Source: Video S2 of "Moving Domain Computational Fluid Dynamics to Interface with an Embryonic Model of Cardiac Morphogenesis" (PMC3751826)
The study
The authors image the beating hearts of living zebrafish embryos at several stages between 20-30 and 110-120 hours post fertilization (hpf), trace the moving inner heart wall, and use it in two-dimensional computer simulations of blood flow.

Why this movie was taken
To make the circulating blood cells visible so that their movement could be tracked by particle image velocimetry. The embryo is at 110-120 hpf and carries Tg(gata1:dsRed)sd2, which labels erythroid (red blood) cells red. Embryos were from a cross with Tg(fli1a:EGFP)y1 (green endothelium and endocardium), but only red is seen in the frames shown. Embryos were treated with PTU to block pigment, anaesthetised with tricaine and held in low-melt agarose; inverted epifluorescence microscope, 20x lens. Single panel, 100 frames. The paper gives a recording rate of 20 frames per second, not stated specifically for this file; the small print at the top left is not legible. Scale bar 15 µm. No heart structures are labelled in the frames.

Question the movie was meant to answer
How do the labelled blood cells move over time, in what direction and how fast?

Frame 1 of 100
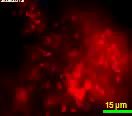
The system is the blood in and around the beating heart of a zebrafish embryo about five days old. Erythroid cells carry dsRed driven by gata1, so they act as natural flow tracers, while plasma, myocardium and valves stay dark. At this age, as known from other work, blood enters the atrium from the sinus venosus, crosses the atrioventricular canal into the ventricle and leaves through the bulbus arteriosus. The chambers contract in sequence, and developing valve leaflets limit backflow. Tracking the cells asks how blood moves through each beat, which matters because flow exerts shear on the endocardium and helps shape valves and chambers.

At this moment, the erythroid cells are unevenly distributed: many crowd into one broad, bright pool, while others lie scattered as separate specks beside it, with a small cluster farther away. The pool is probably a blood-filled chamber, with its haze coming from cells above and below focus; its brightest patch suggests overlapping cells rather than stronger gata1 expression. By the scale bar, specks are only about 2–3 µm wide and the whole bright area about 40 µm, whereas the heart spans about 100 µm in this study's endocardial movie at the same age. The bar therefore probably understates distances about twofold or more. A single frame cannot identify the chamber, the phase of the beat or the flow direction.

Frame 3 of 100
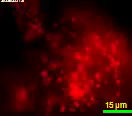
Blood is part-way through filling the probable chamber, with erythroid cells arriving from two sides. Between the second and third frames, the distant cluster advances about 1 µm toward the pool and specks nearer the isolated diffuse spot advance about 2–3 µm. The pool brightens slightly on the side facing them. The sparse region on the pool's other side stays dark, and the isolated spot stays put, so that spot is probably slow or trapped cells, or background fluorescence, outside the main stream. This is real, slow flow rather than a pause.

The much larger change from the first frame to the second should not be read as flow. The dense patch loses its forked shape, haze vanishes from one side of the pool and the distant cluster is rearranged all at once, about three times as much change as in the next step. The opening frame probably does not belong directly before the second, so cells cannot be matched across it.

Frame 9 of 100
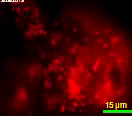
Blood in the probable chamber first shifts outward, then passes into the neighbouring region in one quick pulse. Over the first four steps, the haze of erythroid cells clears from the side facing the incoming cells and thickens toward the outer side. In the last two steps that outer pool dims, and a dense group appears in the formerly sparse region across from the mass, where signal rises about 2.5-fold in three frames. One speck between them becomes a streak, as expected if a cell moved during the exposure. One compartment emptying into another, perhaps atrium into ventricle, fits this order, but cells could also have entered from another depth, and compression blurs single-cell paths.

The original mass shifts about 2 µm toward the inflow side as the group appears, while the isolated diffuse spot stays fixed. The mass is therefore probably carried by moving heart tissue.

The incoming cells almost stop just before the pulse, and the distant cluster slips back by less than 1 µm. A contracting chamber could cause this by pushing blood back or by tugging on the vein. No valve is visible, so chamber identity stays open.

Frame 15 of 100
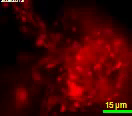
Blood redistributes within the probable chamber while more cells approach it from outside. The second dense group of erythroid cells brightens for two steps, then thins to haze by the last frame, so its cells probably flowed away or left focus. As it starts to fade, a diffuse patch builds on the side nearer the incoming cells and persists, consistent with filling there. The original mass moves about 1 µm farther toward the inflow side, then swings back about 2 µm as the dense group fades, as tissue carried by a filling and emptying chamber would.

The distant cluster stretches into a narrow file, and its leading end advances to the chamber's edge, accelerating from under 0.5 to about 1.7 µm per step. This directed approach suggests an inflow path, probably a vein leading to the sinus venosus. At the assumed frame rate and scale, the cluster moves only about 20 µm/s. Blood crossing the valves inside the heart exceeds 1,000 µm/s at three days (PMC8284633), but these cells are still outside the chamber and the calibration may not apply.

The supposed motion streak nearly holds position for several frames, so it is probably an elongated cell or overlapping cells, not a fast one.

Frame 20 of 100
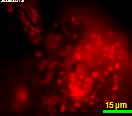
Erythroid cells keep converging on the probable chamber, now along two paths. The front of the incoming file reaches the chamber edge, separates from the cells behind it and blurs into haze there, while the trailing cells advance to about where that front had been. The front cells may have joined the pool or changed depth.

Nearer the isolated diffuse spot, a second loose group also moves toward the pool over three steps, then smears and breaks into faint specks. Because it shifts while nearby specks hardly move, flow explains it better than whole-heart motion, though a single inlet cannot be identified.

The pool fills steadily, its outer part brightening by about a fifth, while the neighbouring region that had held the second dense group continues to darken. A dark gap opens between that region and the original mass. One compartment filling as its neighbour empties suits two chambers working alternately, although cells could also have left the focal plane. I see no clear outflow, so chamber identity remains open.

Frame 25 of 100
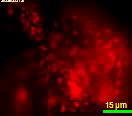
Blood crosses from the probable chamber into the neighbouring region again, mostly in one abrupt step and about 17 frames after the pulse that began near frame 8. For four steps, the haze of erythroid cells beyond the original mass draws back toward the chamber's outer side, leaving its inner part darker. A slanting row of specks between this pool and the dark region beside it barely moves. In the last step the row breaks up, the pool thins, and a diffuse bright patch fills much of the dark region, which had only begun to brighten faintly one frame earlier.

Cells probably crossed that boundary as pressure changed, as when blood passes between chambers. The row could mark slow cells against a wall or closed valve leaflet, but no valve is visible, and a change in depth could look similar. A second pulse in the same place makes a heartbeat likely.

The incoming file stalls and slips back by under 1 µm just before the crossing, again either slight backflow or a tug on the vein. Cells on the second path slow but still move poolward. The original mass narrows and shifts about 1 µm toward the inflow side in the last step, probably with the wall.

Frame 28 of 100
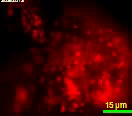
Blood finishes filling the neighbouring region, then packs along its far side while the emptied pool begins to refill. The pool of erythroid cells keeps thinning in the first step. The diffuse patch next to it condenses as a dense group brightens farther along the outer side, as expected if cells are swept there and collect. Over the next two steps this group barely shifts and separate specks emerge within it, which suits slowing cells, although compression can also sharpen a static scene. Between the two dense groups, one bright clump drifts less with each step, supporting deceleration.

The original mass shifts about 1.5 µm farther toward the inflow side, away from the filled region, as a stretching wall might carry it. A dark cleft now cuts it from the cells beyond, where haze and specks build toward the inflow side. The lone cell ahead of the incoming file vanishes as this happens, so it may have entered there or changed depth. The file itself picks up from almost still to about 1 µm per step, and the second path is already moving faster, so refilling follows the transfer almost at once. No valve or clear exit is visible.

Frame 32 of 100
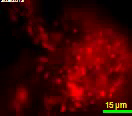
Blood spreads further through the inflow side of the probable chamber as the group collected along its outer side disperses. Haze of erythroid cells brightens around a speck near the inflow edge, shifts deeper into the pool over the next two steps, then thins into a broad veil. This order suggests a packet of cells mixing with blood already inside, though cells rising into focus could look similar. Meanwhile the outer group fades in stages to a few specks, so its cells leave gradually or change depth; no exit is visible.

The incoming file speeds up from about 1.4 to 2.3 µm per step, drawing out into a narrow tip pointing at the pool. Nearer the isolated diffuse spot, separate specks emerge between it and the pool, consistent with continuing supply along the second path. The original mass swings back about 2 µm toward the emptying side and stays intact, probably carried by the wall. Inflow that accelerates while the neighbouring region empties supports pulsatile filling, but not yet a particular chamber.

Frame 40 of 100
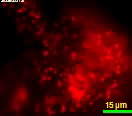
Blood returns to the arrangement it held before the abrupt transfer at frame 25, which suggests a repeating cardiac cycle. Early on, the incoming file of erythroid cells surges to the pool and smears into haze, while the second path's specks streak and disappear, so both supplies probably deliver together. Over the same steps, the region that received the transferred blood darkens, and the slanting row of specks reappears along its boundary.

Flow then slows. The row barely moves, the pool's inner side gradually clears as haze withdraws outward, and new separate cells gather along both inflow paths. The original mass stays anchored, though a small dark gap opens within it.

This return takes about 15–16 frames, near 0.8 s at the assumed rate. That is slow for this age, so anaesthesia or an incorrect frame rate may contribute. Alternating filling on either side of the row fits a valve boundary, perhaps between atrium and ventricle, but a tissue moving through focus remains possible.

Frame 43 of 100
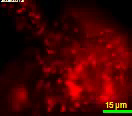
Blood makes its third transfer across the boundary, again about 17 frames after the last, which strengthens the case for a repeating cardiac cycle. The slanting row of erythroid cells blurs in the first step, and the pool thins from the second. The row then breaks up, haze spreads into the region beyond it, and a dense group builds along that region's far side. By the last frame the pool is mostly separate specks, so its cells have probably been squeezed across.

Cells also form an arc reaching from the original mass around a darker centre; swirling flow could do this, but no cell can be followed around it.

The incoming file hardly moves, so inflow from that side again pauses during transfer. Cells on the second path already advance about 1–2 µm per step, so the two supplies are not locked together. A pausing vein suits an upstream chamber emptying into a downstream one, perhaps atrium into ventricle. The original mass keeps its dense core and shifts about 2 µm toward the inflow side, probably with the wall.

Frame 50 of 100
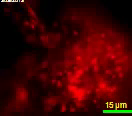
Blood stays packed in the downstream region briefly, then the upstream pool refills as that region disperses. Through frame 45 most erythroid cells on the far side barely shift. By frame 47 the loose specks on the inflow side have largely vanished while haze thickens beyond the original mass, so those cells probably entered the chamber, although they may have changed depth. Faint streaks then point from near the isolated diffuse spot toward the pool and break into specks, suggesting cells that moved fast along the second path.

The incoming file also speeds up, from about 0.5 to 2.2 µm per step, stretching into a thin line behind cells that reach the chamber edge. Meanwhile the dense far-side group narrows, slides inward and fragments, so its blood is dispersing; no exit is visible. This combination matches frame 32, about 17 frames earlier, supporting the same cycle length as the transfers.

The arc's upper clump and the original mass swing together about 3–5 µm toward the emptying region after frame 46, while the isolated spot stays fixed. Moving as one with the beat weakens my swirl idea; slow cells carried by the wall are more likely.

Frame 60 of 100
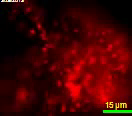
Blood in the probable chamber completes another fill-and-transfer cycle, the fourth transfer seen, about 17 frames after the third. Up to frame 55, the incoming file advances and spaces out into single erythroid cells reaching the chamber edge. It then stops and slips back by under 1 µm at frames 57–58. The pool's inflow side clears meanwhile, and by frame 57 its haze is concentrated along the boundary with the darker neighbouring region. Haze starts crossing at frame 58. By frame 60 the pool has thinned to specks, and the neighbouring region is filled, brightest along its far side.

Clearing from the inflow side before the crossing would suit a contraction that pushes blood forward, with the file's small slip due to slight backflow or a pull on the vein, although the wall is unlabelled and cells could be changing depth. The repeated order and spacing strengthen the case for one chamber emptying into another, perhaps atrium into ventricle. The original mass narrows and shifts about 2–3 µm toward the inflow side, as at the earlier transfers.

The dark centre now largely fills with haze, as part of a lumen that empties and refills would.

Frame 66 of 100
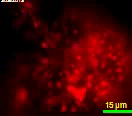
Blood enters its fourth clear refill phase: erythroid cells spread through the probable upstream chamber as the group just transferred downstream disperses. After two nearly still steps, haze builds on the pool's inflow side at frame 63, then brightens deeper inside by frame 65. Meanwhile the far-side group narrows and fragments. In vertebrate hearts the atrium refills while the ventricle ejects, so this overlap supports atrium-to-ventricle flow, although no exit is visible and cells could be changing depth.

One cell beside the incoming file can be followed throughout. It starts almost still and takes longer steps each frame, reaching about 2 µm per step, or roughly 45 µm/s if the calibration holds. The file itself stretches into a thin line and fades. Cells on the second path, already moving at about 1.5 µm per step when the file is nearly still, streak and then separate. The match to frame 50 keeps the cycle near 17 frames.

The dark centre clears again by frame 61, so the haze there was brief, perhaps passing blood or overlying blur.

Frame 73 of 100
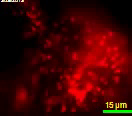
Blood finishes refilling the probable upstream chamber, then slows as it nears the stage that preceded earlier transfers. Through about frame 69, the incoming file of erythroid cells runs to the chamber edge as a thin line while haze spreads across the pool's inflow side. From frame 71 that side clears, and by frame 73 haze lies outward against a sharp edge with the darker neighbouring region, much as at frame 57, about 16 frames earlier. Atrial contraction beginning could cause this shift, but so could settling after filling.

Both supplies decelerate: the file breaks into single cells, and the second path's smear shortens to a streak, then specks.

In the downstream region, the remaining far-side clump shrinks to a speck, moving only about 4 µm in seven steps toward the original mass. Its steady inward drift suggests residual blood draining or being carried by the wall, still without a visible exit. The original mass stays anchored. If the cycle holds, the next transfer is due within a few frames.

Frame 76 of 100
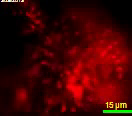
Blood makes its fifth transfer across the boundary, on the schedule predicted from the ~17-frame cycle. After one nearly still step, the sharp edge of the upstream pool starts to dissolve at frame 75. By frame 76 erythroid cells have spread as broad haze into the neighbouring region, brightest on its far side, while the pool has thinned. Filling is probably unfinished. Atrial contraction filling the ventricle remains the best explanation, though no valve is visible.

Specks along the pool's outer edge and the original mass shift about 1–3 µm the opposite way, mostly in the last step, while the isolated diffuse spot stays fixed. Those cells are therefore probably carried by moving heart tissue, perhaps as the atrioventricular region is drawn toward the atrium, rather than flowing backward. Tracking every speck as blood would then misread wall motion as flow.

The incoming file slips back by under 1 µm at frames 74–75, then stands almost still, so its inflow again pauses around transfer. The second path slows only to about 1 µm per step and keeps moving poolward.

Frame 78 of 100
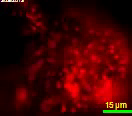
Blood completes its fifth transfer, again about 17 frames after the last. The probable upstream pool is now mostly separate erythroid specks, while its neighbour's haze has condensed into a dense group along the far side. Most of that brightening takes one step; the group then compacts only modestly, so cells are probably arriving fast and slowing where they pool.

The original mass and the specks along the outer side, which had shifted together, now move apart by about 1–2 µm each: the mass goes toward the inflow side and the specks outward, while the isolated diffuse spot stays fixed. A downstream chamber stretching as it fills, probably the ventricle, could carry wall-bound cells apart this way, though the mass also loses some brightness at its inner edge, so lost cells may contribute.

The incoming file still creeps, under 1 µm in two steps, but scattered cells ahead of it move about 2 µm poolward and those on the second path lengthen into smears. The upstream chamber may be starting to relax and refill.

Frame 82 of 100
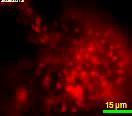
The downstream chamber, probably the ventricle, now appears to eject while blood begins to refill the chamber upstream. The dense far-side group of erythroid cells holds for one step, narrows by frame 80, then fades to a diffuse patch by frame 82. As it fades, the original mass shifts about 2 µm toward that side while specks along the outer side move about 1–3 µm inward, mostly in the last step; the isolated diffuse spot stays fixed. This reverses the spreading seen during filling, as expected if a contracting wall carries these cells together. Still, no exit is visible, and cells leaving focus could add to the fading.

The incoming file accelerates from about 1 µm per step to about 2.4 µm, drawing out into a streak. On the second path, smears break into separate specks and thin haze spreads poolward. The file surging as the far-side group disperses matches frame 65, about 17 frames earlier, and strengthens the case for ventricular emptying alongside atrial refilling.

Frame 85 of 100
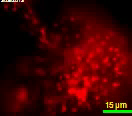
The downstream chamber, probably the ventricle, appears to finish emptying while the upstream one refills. The remaining far-side patch of erythroid cells fades mostly in the first step, leaving a few specks by frame 85, though no exit is visible.

Specks in the pool's middle, the original mass and the dark centre all shift about 1–3 µm toward the emptied side, while the isolated diffuse spot stays fixed. A contracting ventricle could draw the tissue beside it inward, opposite to the shift during transfer at frame 76. Because the dark centre travels with the mass and keeps its shape, I was probably too quick at frame 60 to call it open lumen; a gap among wall-bound cells also fits.

The incoming file advances 2–2.5 µm per step, near 45 µm/s if the calibration holds. Its leading streak keeps a similar length, so it is probably paired or elongated cells. On the second path, specks smear and vanish as haze builds at the pool's inflow edge, then lies deeper inside by frame 85, suggesting fresh blood entering.

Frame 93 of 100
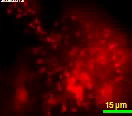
Blood completes another upstream refill and begins its sixth transfer into the downstream chamber, probably the ventricle. By frame 88 the last cells on the downstream side have dimmed, leaving a dark region beside a sharp, slanting edge of haze. Over the next four frames the upstream pool's inflow side clears and its haze shifts outward, as before earlier transfers. Faint haze crosses at frame 92; one step later a diffuse patch of erythroid cells brightens on the far side, so filling has only begun.

Both supplies slow first. The incoming file breaks into single cells, nearly stops by frame 90 and slips back by under 1 µm at frames 91–92, while smears on the second path resolve into specks that still creep poolward. As blood crosses, the original mass and outer-edge specks shift about 2 µm the opposite way while the isolated spot stays fixed, repeating the probable wall motion of frame 76.

Five intervals now span about 85 frames, averaging 17 per beat, or roughly 70 beats per minute if 20 frames per second applies. Such regularity favours a steady heartbeat over chance focus changes, though no valve or exit is visible.

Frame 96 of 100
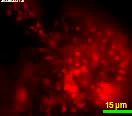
Blood completes its sixth transfer, filling the downstream chamber, probably the ventricle, in a fast burst that soon slows. The far-side group of erythroid cells brightens most in the first step and then only broadens slightly, while haze in the upstream pool thins to separate specks. Cells between the original mass and that group also clear, probably swept onward, although some could have left focus.

The original mass shifts about 2–3 µm toward the inflow side and outer-edge specks about 2 µm outward, while the isolated spot stays fixed. This repeats the spreading of frame 78 and again suggests a wall stretched by filling. The dark gap keeps its place beside the mass, which favours a space among wall-bound cells.

The incoming file rises only from almost still to about 1 µm per step. One cell on the second path, however, accelerates poolward from about 1 to nearly 3 µm per step and lengthens, and its neighbour smears out. As at the earlier transfers, that path speeds up first, probably as the upstream chamber begins to relax.

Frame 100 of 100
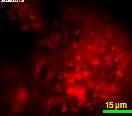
The downstream chamber, probably the ventricle, appears to eject again while blood refills the chamber upstream, about 17 frames after the sequence near frame 82. The far-side group of erythroid cells first tightens into a smaller clump, then fades mostly after frame 98 to scattered specks, with no exit visible. The original mass moves about 3–4 µm toward the emptied side and specks along the outer side about 1–2 µm inward, while the isolated diffuse spot stays fixed, again suggesting a contracting wall.

Haze brightens in the upstream pool by frames 97–98, as streaks on the second path vanish, then thins into a veil. The incoming file accelerates steadily from about 1 to 2.2 µm per step, lagging the second path, which was already fast.

Across the movie, blood converges along two paths, then crosses in six pulses about 17 frames apart. Absolute speeds depend on an uncertain calibration, and wall-carried cells would mislead flow tracking; chamber identities remain inferred.

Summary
Blood moves through the embryonic heart in pulses, with gata1:dsRed erythroid cells as tracers. They converge on a filled pool along two paths, a narrow file and a looser stream. The pool then passes cells into a neighbouring region, which is probably atrium filling ventricle, though chambers and valves are unlabelled.

Six transfers occur, centred near frames 8, 25, 42, 58, 76 and 93 (about 0.4, 1.2, 2.1, 2.9, 3.8 and 4.6 s at the assumed 20 frames per second). They recur every 16.6–17.6 frames (about 0.85 s, or 70 beats per minute). Before each, the pool's inflow side clears and the file stops and slips back by under 1 µm. Cells then gather on the downstream far side and disperse as the pool refills and the file speeds up, consistent with ventricular ejection during atrial filling. In every beat, a persistent bright mass and the outer-edge specks also move, probably carried by the wall. No exit or lasting change in rhythm is visible. The first frame is out of sequence: it nearly duplicates frame 75.

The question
The movie answers this partly. Direction is fairly clear: cells approach along two paths, then cross from the pool to its neighbour in about three frames, six times, 17 frames apart.

Speed is weakly answered. The file ranges from a slight backward slip just before each transfer to about 2.0–2.4 µm per frame during refilling. The looser stream usually moves about 1–4 µm per frame and almost stops only before transfers. That gives peaks of roughly 40–80 µm/s if frame rate and scale hold. Both are doubtful: by the scale bar both chambers together span only about 40 µm, against about 100 µm for the heart in this study's endocardial movie at the same age, and 70 beats per minute is slow beside the roughly 120 of other anaesthetised larvae (PMC3790852). The transfer is too fast and blurred to follow single cells. Depth changes, compression and wall-carried cells further limit tracking, and the outflow path is not seen.

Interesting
1. A dense mass stays through every beat, swinging about 3 µm and back each time. It could be erythroid cells held in recesses between muscle ridges, or signal from the wall. Its persistence is clear; its identity is uncertain. Imaging it with endocardial EGFP in fast optical sections, and photobleaching it to see whether unbleached cells replace it, would test this.

2. The second path speeds up about three frames before the file in nearly every beat, and keeps moving poolward while the file slips back. The two could be separate veins with different resistance or distance from the heart, or the second could lie in the sinus venosus itself. The slip could be backflow as the atrium contracts, or a tug on the vein. Confidence is moderate for the timing and low for the causes. Faster imaging of both veins with their walls labelled would test it.

3. In all six transfers, the mass and outer-edge specks first move opposite to blood, then spread apart. The atrioventricular region may be drawn toward the atrium before the ventricle stretches. Confidence is high that the motion repeats with the beat, low for this mechanism. Tracking a myocardial reporter alongside the blood, and repeating after stopping contraction, would separate wall motion from flow.

